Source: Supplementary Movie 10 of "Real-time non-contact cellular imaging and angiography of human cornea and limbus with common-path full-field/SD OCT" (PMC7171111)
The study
The authors build a microscope combining full-field and spectral-domain optical coherence tomography, which tracks the axial position of the eye, and use it to image the ocular surface of three healthy human volunteers without touching the eye.

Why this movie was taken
It belongs to the part on the tear film, the liquid layer covering the cornea. The reference arm was blocked, so the instrument worked as a conventional reflection microscope with 850 nm light. No dye or other medication was used; grey level is directly reflected light. An image of stray light taken without the eye was subtracted to raise contrast. Subjects kept their eyes closed for 2 min before each examination. Single en face panel, labelled as blink and tear flow; the instrument's field is about 1.25 mm × 1.25 mm. The printed clock runs from 0 to 10 s. The scale bar is unlabelled, probably 400 µm as in the matching figure; the frame interval is not stated for this movie.

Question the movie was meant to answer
Does the tear film move or change in appearance around a blink, and if so in what direction, how fast and for how long?

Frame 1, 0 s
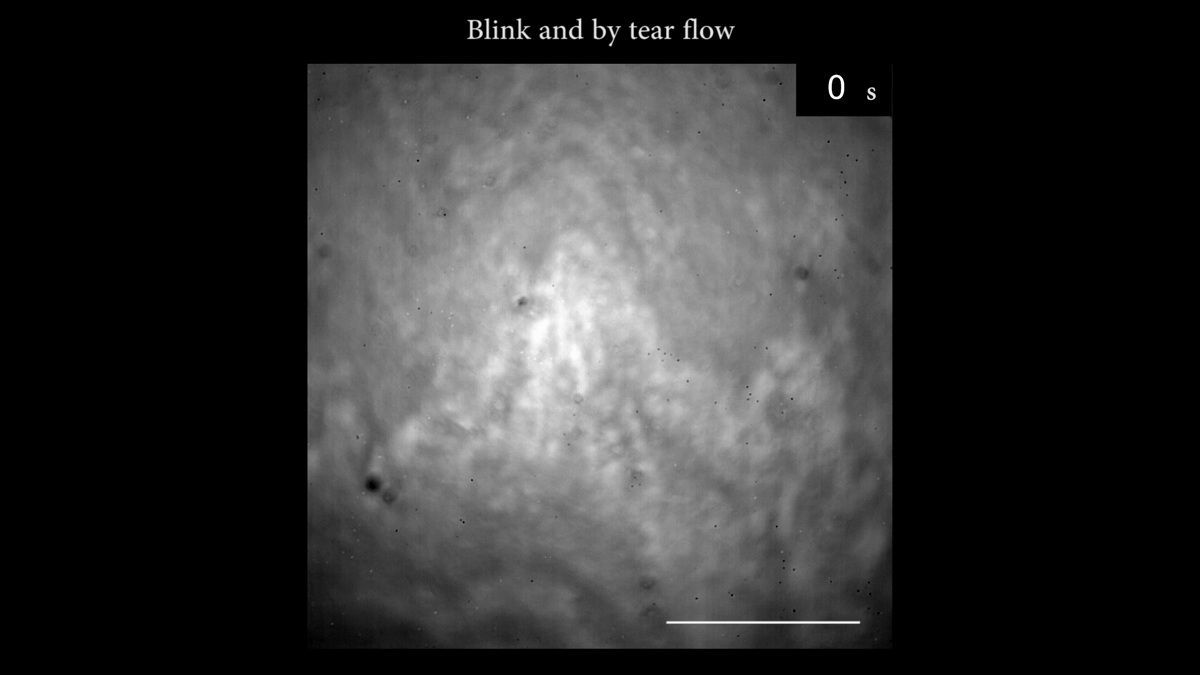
The tear film is a liquid coat a few micrometres thick over the corneal epithelium, and each blink rebuilds it. Lacrimal glands supply its watery bulk, goblet cells and surface epithelial cells supply mucins that keep it wetting the cornea, and meibomian glands in the lid margins supply the thin outer lipid layer that slows evaporation. In other studies, the opening upper lid stretches this film. The lipid then keeps drifting upward for about a second or more, because a surface-tension gradient pulls it toward lipid-poor regions and drags some of the watery layer along. The movie asks whether such flow appears here without dye, and how quickly it settles.

At 0 s the eye is open and the film's reflectivity is uneven: cloudy patches and short streaks are brightest near the centre, and the lower part is dimmer. This mottling probably reflects local differences in lipid thickness, although uneven illumination and defocus could add to the broad gradient. No epithelial cell borders can be made out, consistent with light returning mainly from the tear surface. The sharp dark specks may be dust in the optics, so only those that move can be read as tear-borne particles. One frame cannot show flow, or how long ago the last blink occurred.

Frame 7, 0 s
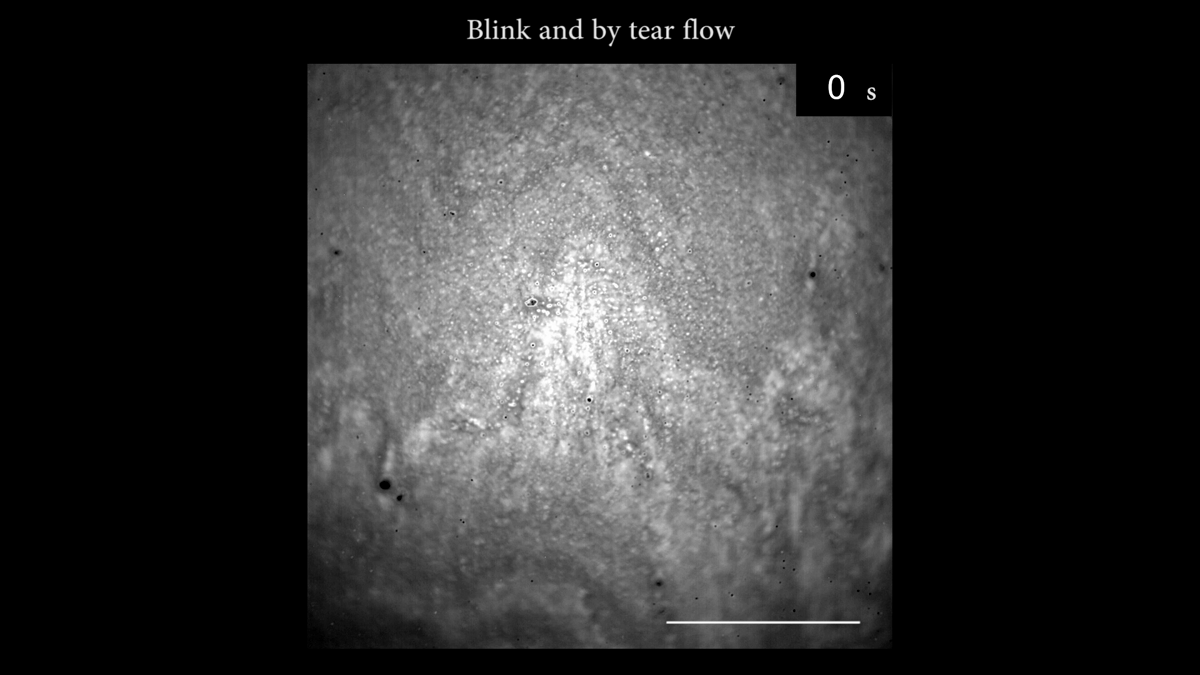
The tear film turns out to carry a dense population of small particles, probably lipid or meibum droplets, mucin clumps and shed cell debris; without a dye, reflection alone cannot tell these apart. Many appear as bright dots or rings, some with dark centres. They did not form in this interval: blurred discs seen earlier sharpen in place, so the film has come into focus.

The larger dark particles, the fine droplets around them and the cloudy patches all move sideways together by roughly 20–25 µm, keeping their spacing. A shared shift like this fits a small eye movement better than flow within the film, and no upward drift stands out. The tiny specks that stay fixed are dust in the optics, whereas several larger dark bodies move with the film and are probably tear-borne, so they can serve as natural tracers. The lids have not entered the field, so this is a baseline before any visible blink.

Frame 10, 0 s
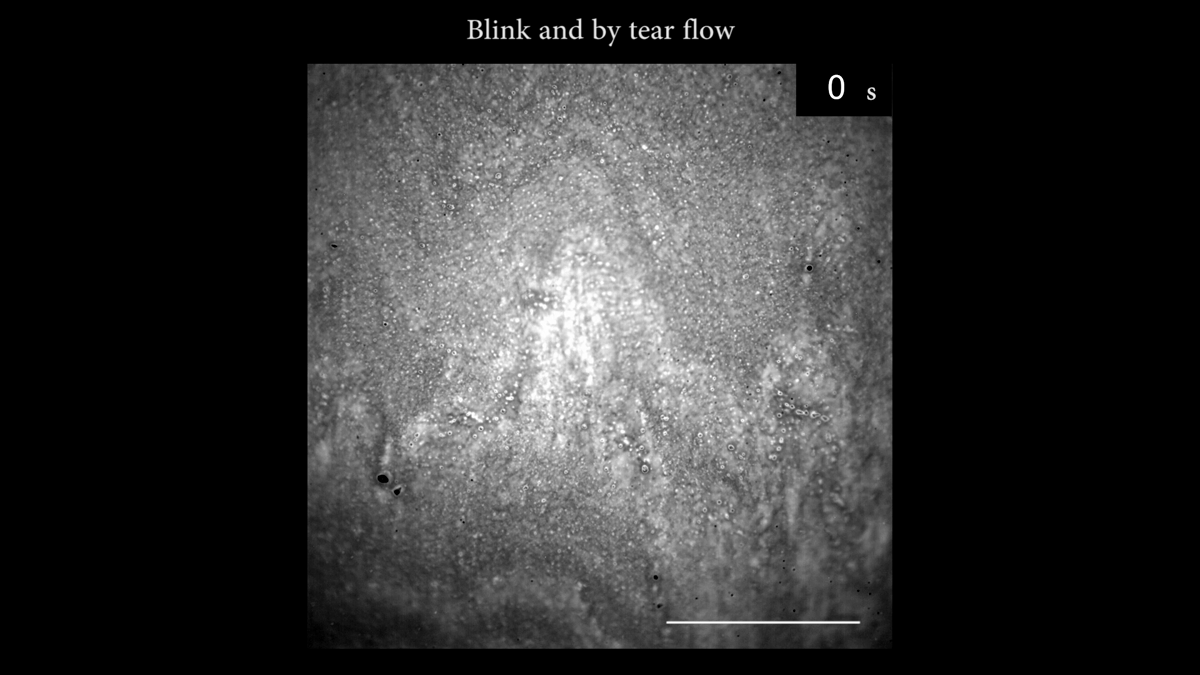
The tear film still shows no flow of its own: its particles and cloudy patches shift together by about 15 µm, mostly upward if the image is upright. The large dark bodies near the edges and the droplet clusters between them keep their spacing, while the optical dust stays fixed. A small eye movement is the likeliest cause. A uniform upward drift of the film cannot be excluded, because no epithelial landmark is visible beneath it.

The droplets also prove to be spread right across the film rather than gathered centrally. Those toward the periphery now sharpen into dots and rings, while a dark flake and a dark-cored droplet near the centre blur. This is probably the focal plane meeting the domed cornea in a wider ring after a slight axial eye movement, so the droplets have not spread outward or newly appeared. No lid is in view, so the blink remains unseen.

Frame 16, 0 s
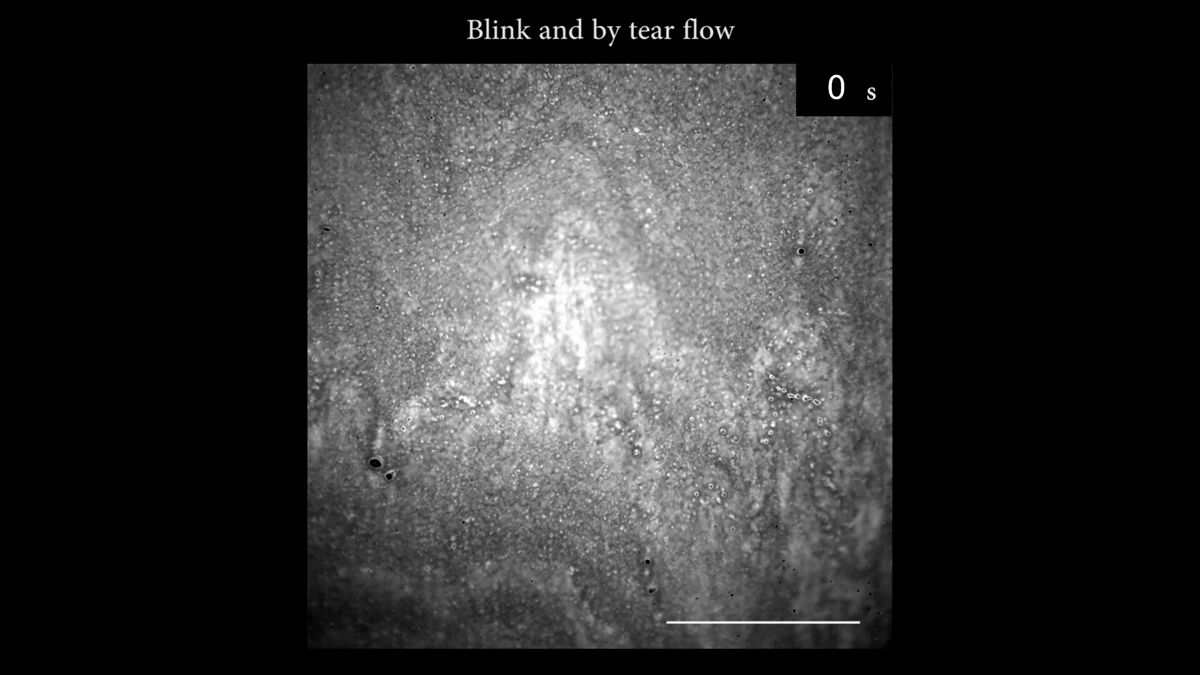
The tear film is still carried as one sheet, with no internal flow detectable. The paired dark bodies, the dark-cored particle on the opposite side, the droplet chain near it and the central cloudy patches all move about 35 µm, mainly upward and slightly sideways, keeping their spacing to within a few micrometres. Liquid flowing at different speeds across the film should have stretched these patterns. A small eye rotation explains the motion most simply, but this is the second mainly upward shift in a row, so a uniform post-blink drift remains possible.

The central droplets blur and then partly sharpen again in their original pattern. That supports the earlier reading of axial eye movement and argues against droplets dissolving or spreading. The faint vertical streak attached to the dark pair travels with it. It may be a trace left in the film by earlier lid-driven motion, though this is a guess. No lid is visible, so the blink is still to come.

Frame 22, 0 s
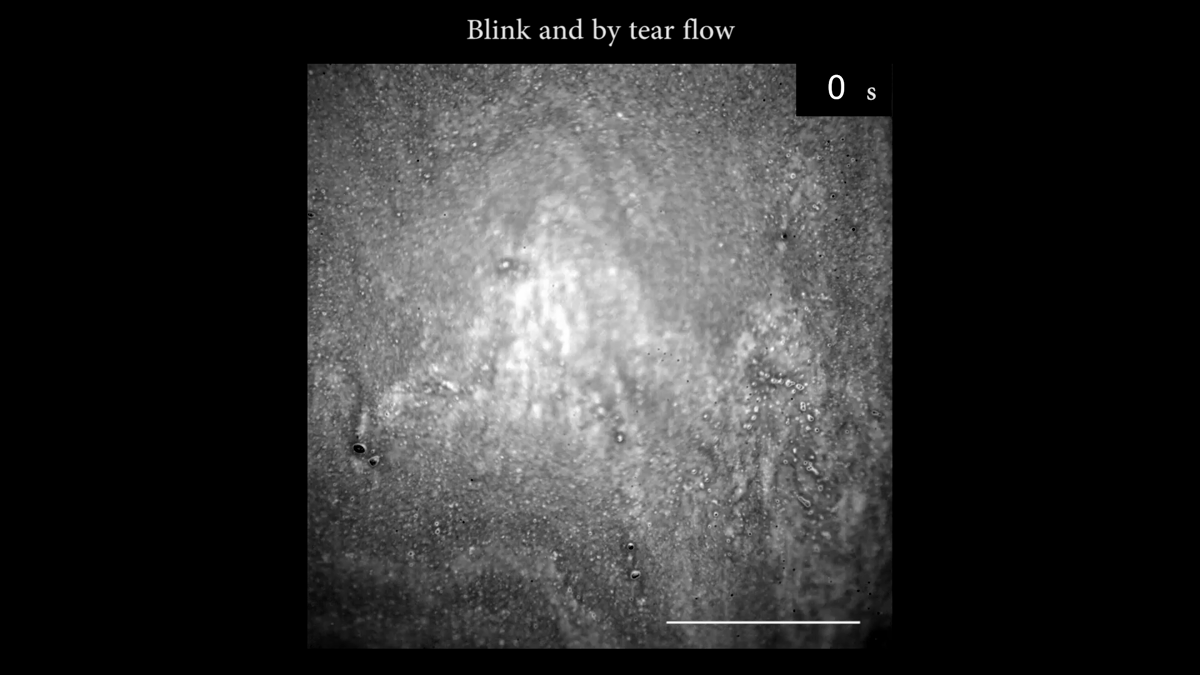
The eye is probably driving the sideways motion, but the upward motion is steadier and may include tear flow. The film first jumps sideways by about 45 µm, fast enough to smear its droplets along that direction, then drifts back about 10 µm. A film relaxing after a blink should not overshoot and reverse like this, whereas small fixational eye movements do. The paired dark bodies, the dark particle opposite, the lower dark pair and the droplet chain all end about 45 µm away diagonally, with their spacing kept to within a few micrometres.

The upward component continues through both the jump and the return, at about 10 and then 20 µm. With the two earlier upward shifts it makes about 80 µm in half a second, all in one direction. That regularity fits either a residual upward creep of the film or a slow eye drift of about 0.15 mm/s, and with no epithelial landmark the two cannot be separated.

The central droplets sharpen while the periphery blurs, then the reverse, which supports the domed-cornea reading. Elongated bodies below the droplet chain now become clear; they are probably mucin strands or merged lipid droplets coming into focus. No lid has appeared.

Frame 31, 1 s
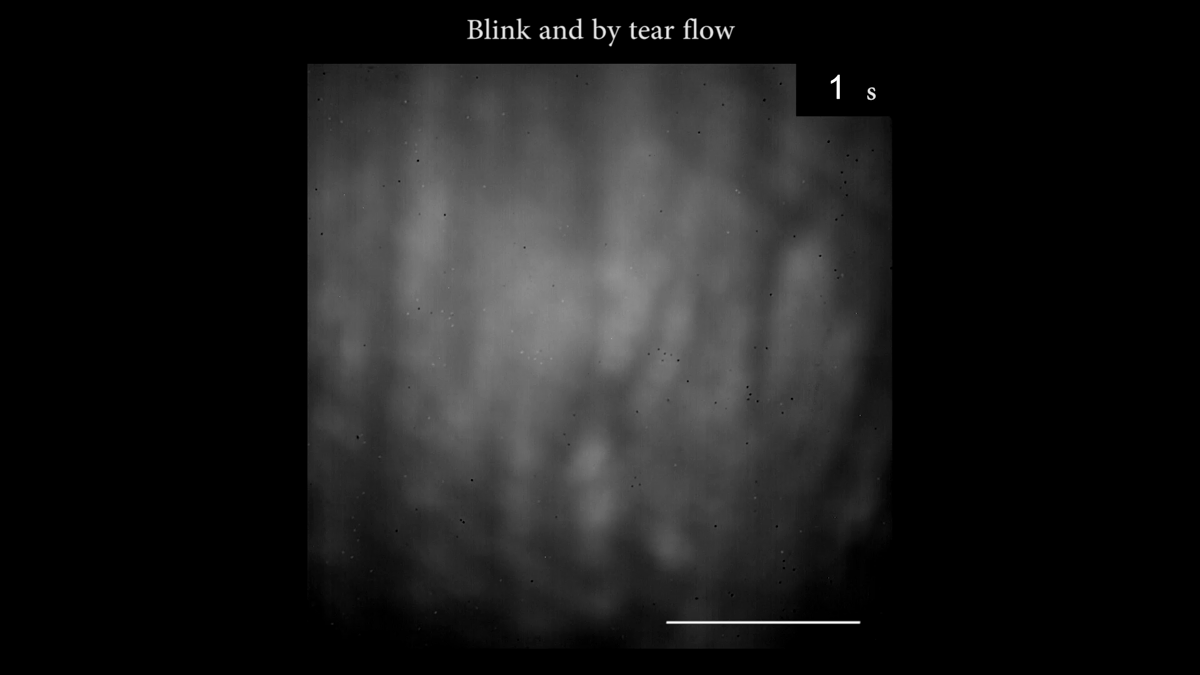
The blink has probably crossed the cornea, hiding the tear film for between 0.1 and 0.3 s. The sheet of droplets and dark bodies vanishes between two successive camera images, and at first essentially no light returns from the eye, as expected if the lid blocks the beam or lies far out of focus. Faint, defocused oblique bands follow, with a dark body at the upper edge; these may be lid skin or lashes crossing as the eye reopens. In other studies, the closing upper lid compresses the lipid layer and mixes the watery layer beneath, while the eyeball retracts slightly. No lid edge is resolved here, so neither the sweep nor its direction can be confirmed.

By 1 s more light has returned, now as broad, blurred, mostly vertical streaks. This is probably the reopened tear surface lying out of focus, with lipid drawn into vertical bands by the lid's travel, although a defocused lid surface cannot be excluded. With every tear-borne tracer gone, flow cannot be measured yet; the next test is whether the old droplet pattern returns or a new one replaces it.

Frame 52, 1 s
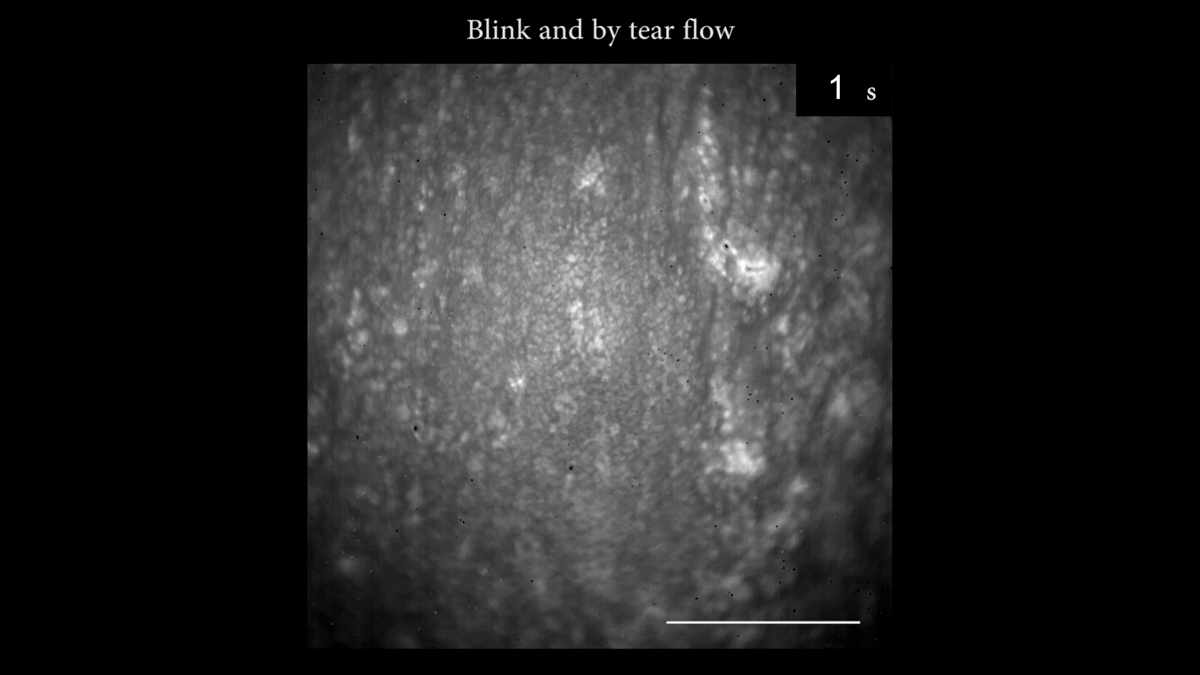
The blink has disrupted the tear surface, and the film is now surging upward (if the image is upright) and slowing. A dark-cored particle enters low and crosses nearly the whole field; the hook-shaped bright clump then continues the climb. Together they record about 1.3 mm of travel in roughly 0.6 s. The first measurable step runs at about 4 mm/s and the last at about 1.2 mm/s. Tear particles tracked in other studies also move at several millimetres per second about 0.1 s after a blink (PMC13315710), and this deceleration fits surface-tension-driven spreading of lipid.

Particle, hook and neighbouring clumps nearly keep their spacing: the upper film runs only about 2–4% faster than the lower in the earliest steps, and no difference is resolved later. The surface therefore moves as a coherent sheet, much as a cohesive lipid layer probably would. A decaying eye rotation could also do this, since no epithelial landmark is visible.

The film sharpens into fine grains, probably lipid droplets, and vertical trails, perhaps drawn by the lid. This makes the earlier blurred streaks more likely defocused tear film than lid. The pre-blink droplet pattern is not in view, so the old film has been displaced, mixed or both.

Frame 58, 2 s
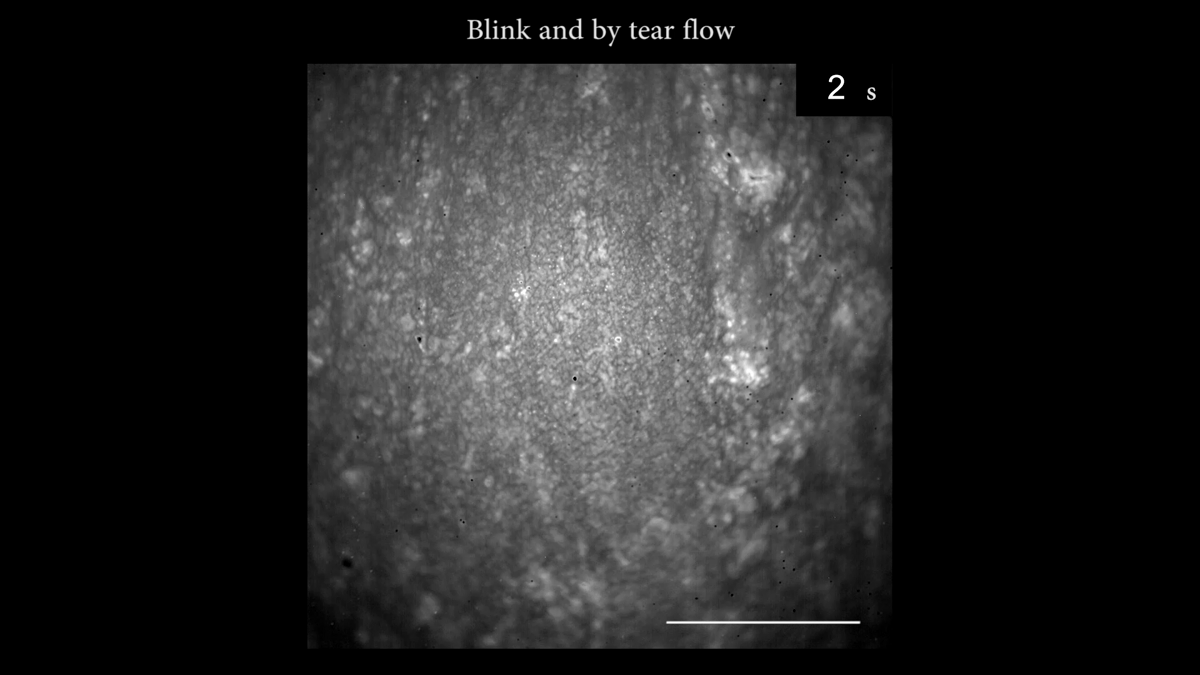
The post-blink tear film is still climbing but losing speed, as expected when spreading lipid evens out the surface-tension gradient while the watery layer beneath drags on it. The hook-shaped clump, the bright clump below it and two dark particles on the other side all rise by about 190 µm; the second part covers about 80 µm against 115 µm for the first, or 30% slower if frames are evenly spaced.

Their spacing holds to within a few micrometres and the vertical trails do not bend, so the lipid surface still behaves as a sheet with no resolved shear. The steady one-way slowing favours film flow over a small eye jump, though a slow eye rotation remains possible. The roughly 10 µm sideways shift may be eye movement.

Tiny droplets and a ring-shaped particle sharpen where blurred grains already lay, so they came into focus rather than forming. A dark body rides in from below, showing that film from lower on the cornea is replacing what leaves above.

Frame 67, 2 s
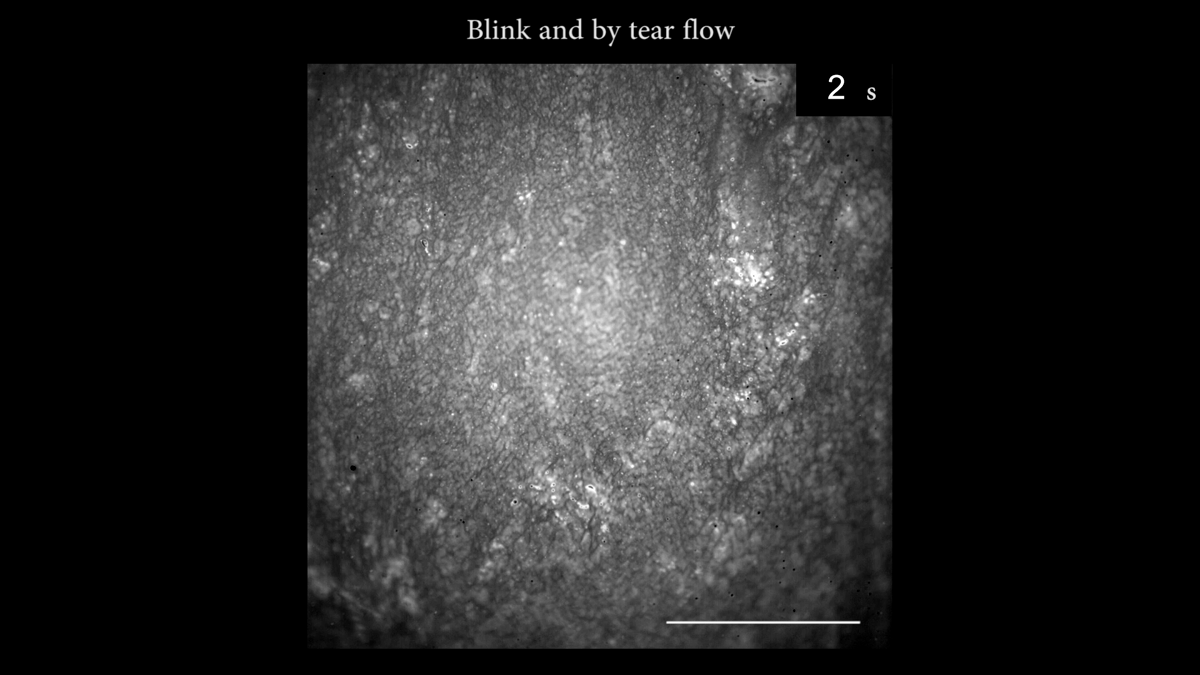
The post-blink film keeps climbing and slowing, probably because spreading lipid is using up its surface-tension gradient against drag from the watery layer. The hook-shaped clump, the bright clump below it and the dark bodies on the opposite side all rise by about 200 µm in roughly 0.3 s, an average of about 0.65 mm/s. Speed falls within the interval from about 0.8 to about 0.4 mm/s, roughly half. Relative spacing holds to within about 10 µm, so the surface still moves as a sheet.

A sideways excursion of about 20 µm reverses midway without interrupting the climb; this is probably a small eye movement superimposed on the flow.

After a brief defocus, the surface resolves into a fine mesh of bright grains separated by dark seams, probably lipid domains. The mesh rides up with the clumps, so it belongs to the film rather than to a stationary epithelium beneath. The bright clump and a lower cluster resolve into ring-like droplets where blurred patches already lay, while the centre blurs. This again fits focus on a domed cornea, rather than new droplets forming.

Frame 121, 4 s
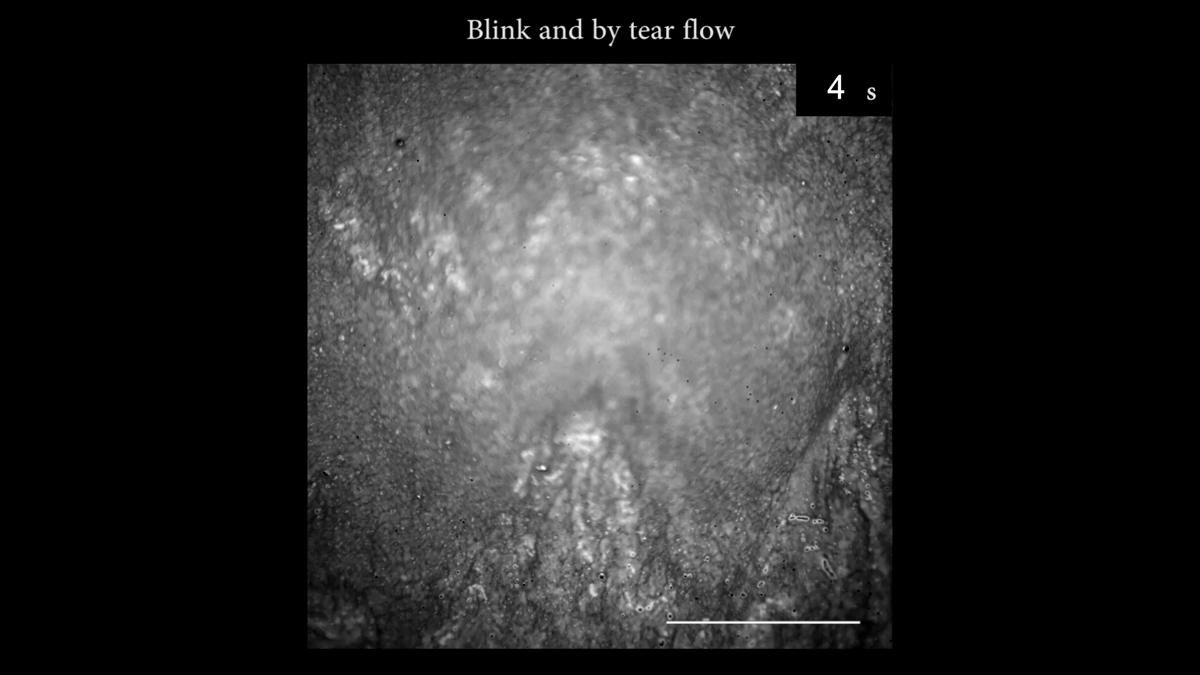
The post-blink tear film is still climbing at 4 s, about 3 s after the blink, so it has slowed but not settled. The dark body on one side, the lower droplet cluster and the cloudy patches have all been carried about 690 µm upward and 95 µm sideways, keeping their arrangement. Speed falls from about 0.4 mm/s to less than 0.2 mm/s; only about 130 µm belongs to the last 0.7 s, and a slight final reversal is probably eye movement. Near 3 s the film seems to leap up, fall back and leap again, but one image is torn and shown out of order; with the images reordered, the climb is smooth and no backflow occurs.

Film from below now fills the lower field. It carries a bright clump trailing finger-like strands and, beside it, an oblique dark seam bordering a coarser region with rod-shaped and ring-like droplets. These are probably lipid domains of different thickness, pulled into strands by flow or the lid. They rise together without resolved shear.

The central mesh sharpens and then blurs again while the edge droplets do the opposite, consistent with axial eye movement, perhaps pulse-driven, rather than change in the film.

